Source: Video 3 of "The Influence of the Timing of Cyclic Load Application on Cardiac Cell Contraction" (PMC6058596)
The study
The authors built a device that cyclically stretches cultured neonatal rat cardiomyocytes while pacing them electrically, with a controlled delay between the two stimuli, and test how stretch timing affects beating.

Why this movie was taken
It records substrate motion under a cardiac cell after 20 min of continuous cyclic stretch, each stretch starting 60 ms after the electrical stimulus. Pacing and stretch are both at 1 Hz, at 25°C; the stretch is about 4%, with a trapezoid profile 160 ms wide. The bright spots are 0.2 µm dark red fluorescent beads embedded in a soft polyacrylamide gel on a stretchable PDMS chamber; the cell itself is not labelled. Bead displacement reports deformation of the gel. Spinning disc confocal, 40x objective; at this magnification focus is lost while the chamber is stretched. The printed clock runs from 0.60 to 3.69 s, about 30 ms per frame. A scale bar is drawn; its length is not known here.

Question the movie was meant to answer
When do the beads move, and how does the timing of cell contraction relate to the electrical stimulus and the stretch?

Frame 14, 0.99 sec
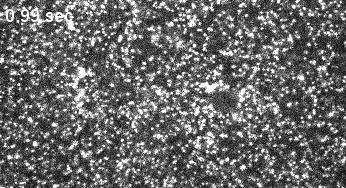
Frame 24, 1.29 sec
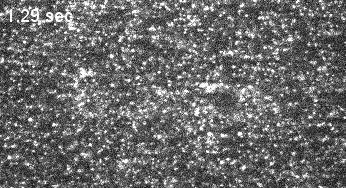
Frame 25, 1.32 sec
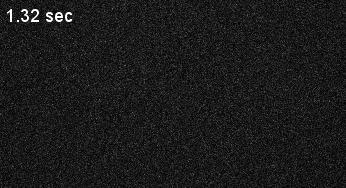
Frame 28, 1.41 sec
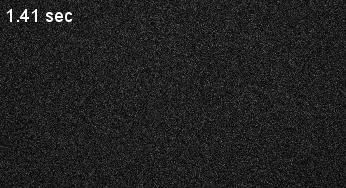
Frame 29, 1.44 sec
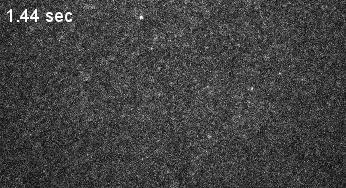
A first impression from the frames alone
A full second contraction in each stretch interval, so the cell beats about twice per pulse. Seen in the frames and earlier notes: the two ends converge and part while the gel is in focus and unstretched, peaking near 0.78, 1.98 and 3.00 s. The last two follow complete relaxation of the beat that starts with the stretch, and distant beads stay nearly still. The background describes one pulse and one stretch per second and does not mention a second beat. Known: relaxation followed by a new rise of force needs a new rise of calcium. Inference: 20 min of stretch at this delay may have induced extra activations, since the companion 1 min movie described in the summary shows one beat per stretch. Other causes are time in culture, light exposure, a stray second pulse or a beating neighbour outside the field.

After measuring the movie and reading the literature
Stretched heart cell adds an extra early beat
After 20 minutes of rhythmic stretching, this paced heart cell contracts fully before each electrical pulse and starts contracting again after it, which the authors already plotted and described.

What could not be tested comes first: no calcium, voltage or stimulator record exists for the extra beats, and no light-matched control was found. The cause is therefore inferred.

What is seen is firm. The two ends of this cell draw together in 3 of 3 in-focus windows, by 4.1-4.7 pixels against 0.1 at rest, while far beads move 0.2-0.3 pixel. The displacement fields correlate 0.99-1.00. Two of the three beats are seen from relaxation to relaxation in steady focus, which excludes defocus and recoil. The start and fall of the pulse-linked beat are seen 3 of 3 times; its peak is never seen. About two beats per pulse is thus well supported, for this cell.

The paper's other movies fit a dependence on stretch history but do not prove it. The same cell at 1 min has no full beat between pulses (Video 2, registered at 0.90), nor has Video 4, nor Video 1. At 20 min, Video 6 peaks early in 12 of 16 windows and relaxes substantially in 10; 4 windows have none. Video 5 shows only early onset. So 2 of 3 of the 20-min movies show separate early beats.

The likeliest explanation is spontaneous activation promoted by repeated stretch, followed by the paced beat. Variable timing and gaps in Video 6 speak against a stray pulse. Within this movie, however, beats 2 and 3 keep nearly the same delay from the preceding stretch, so this movie alone does not exclude a time-locked trigger, and I withdraw my earlier claim of large jitter here. The paper's pacing-only trace has no extra beats (one representative cell). Perpendicular stretch gives under 7% shifted contractions, although 2 of 11 such cells still show a shift. Calcium was recorded only before stretch, at its start, or after 1 min.

None of this is new. The text reports early beating and a second contraction, citing this movie; Figure 4B plots it; Figure 3C appears to use one of its double beats to define the phase shift; Figure 5 gives the population. The authors offer the same explanation. Slow, lasting change of beating by cyclic deformation is also described elsewhere (PMC5797104).

One leftover is a weak wobble in 1 of 3 intervals at 1 min. It is plotted in Figure 4B middle, is near drift level, and is absent from the other intervals and from Video 4.

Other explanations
1. Stray or time-locked second stimulus: about 6%. For: beats 2 and 3 share nearly the same delay. Against: Video 6 timing varies over 0.33 s with 4 of 16 windows empty; absent at 1 min with the same rig. Not testable without the log.

2. Time, light or temperature alone: about 13%. For: 1-min and 20-min movies differ in age and exposure too. Against: Figure S2B (one trace), perpendicular and late-phase stretch cells mostly unshifted. A light-matched control cannot be run here.

3. Focus or recoil artefact: under 2%. Against: steady focus and opposed motion of the two ends in beats 2 and 3; the same analysis gives no such beat in Video 2.

4. Beating neighbour outside the field: about 4%. Motion converges on this cell and far beads move little; a trigger from a neighbour is not excluded.

5. Afterdepolarisation or delayed stretch-activated trigger: a possible route within the main explanation, untested. Its absence at 1 min argues only against an immediate response.

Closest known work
Nearest: PMC6058596 (source, opened). Same movie, same event, same explanation; nothing of the main finding is left as new.

PMC5797104 (opened, passages): theory of mechanically driven cardiomyocytes, describing Nitsan 2016: about 15 min to entrain, new rate kept for about 1 h. Same: slow change of spontaneous beating by cyclic deformation. Differs: local probe, no electrical pacing.

PMC9541716 (opened, passages): stretch and spontaneous activity in murine cultures; says engineered tissues might beat faster on stretch and favour extrasystoles. Differs: multicellular, no phase-controlled pacing.

PMC7179564 (not opened, search extract): stretch acutely raises calcium spark rate. Differs: sparks, not beats.

PMC8152234 (not opened, search extract): X-ROS signalling largely offset by troponin buffering.

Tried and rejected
Focus recovery, rigid drift, repeated frames and neighbour motion rejected as the source of beats 2 and 3.

Earlier eye count for Video 6 (12 of 16) replaced by a measured one: 12 of 16 peak in focus, 10 relax substantially. Its beat templates agree at 0.83-0.95, and some peaks match at only 0.40-0.68, so the count is approximate.

My earlier statement that jitter in this movie exceeds 100 ms is withdrawn: it depended on beat 1, whose preceding pulse is not recorded. Beats 2 and 3 differ by only about 0.05 s.

Component analysis of Video 2 drifted; replaced by projection on the registered beat field. Dark frames were discarded. Residual stretch may contaminate the first frames after each dark gap, including the 1.2-1.6 amplitudes in Video 2, so I do not use them to claim weakening.

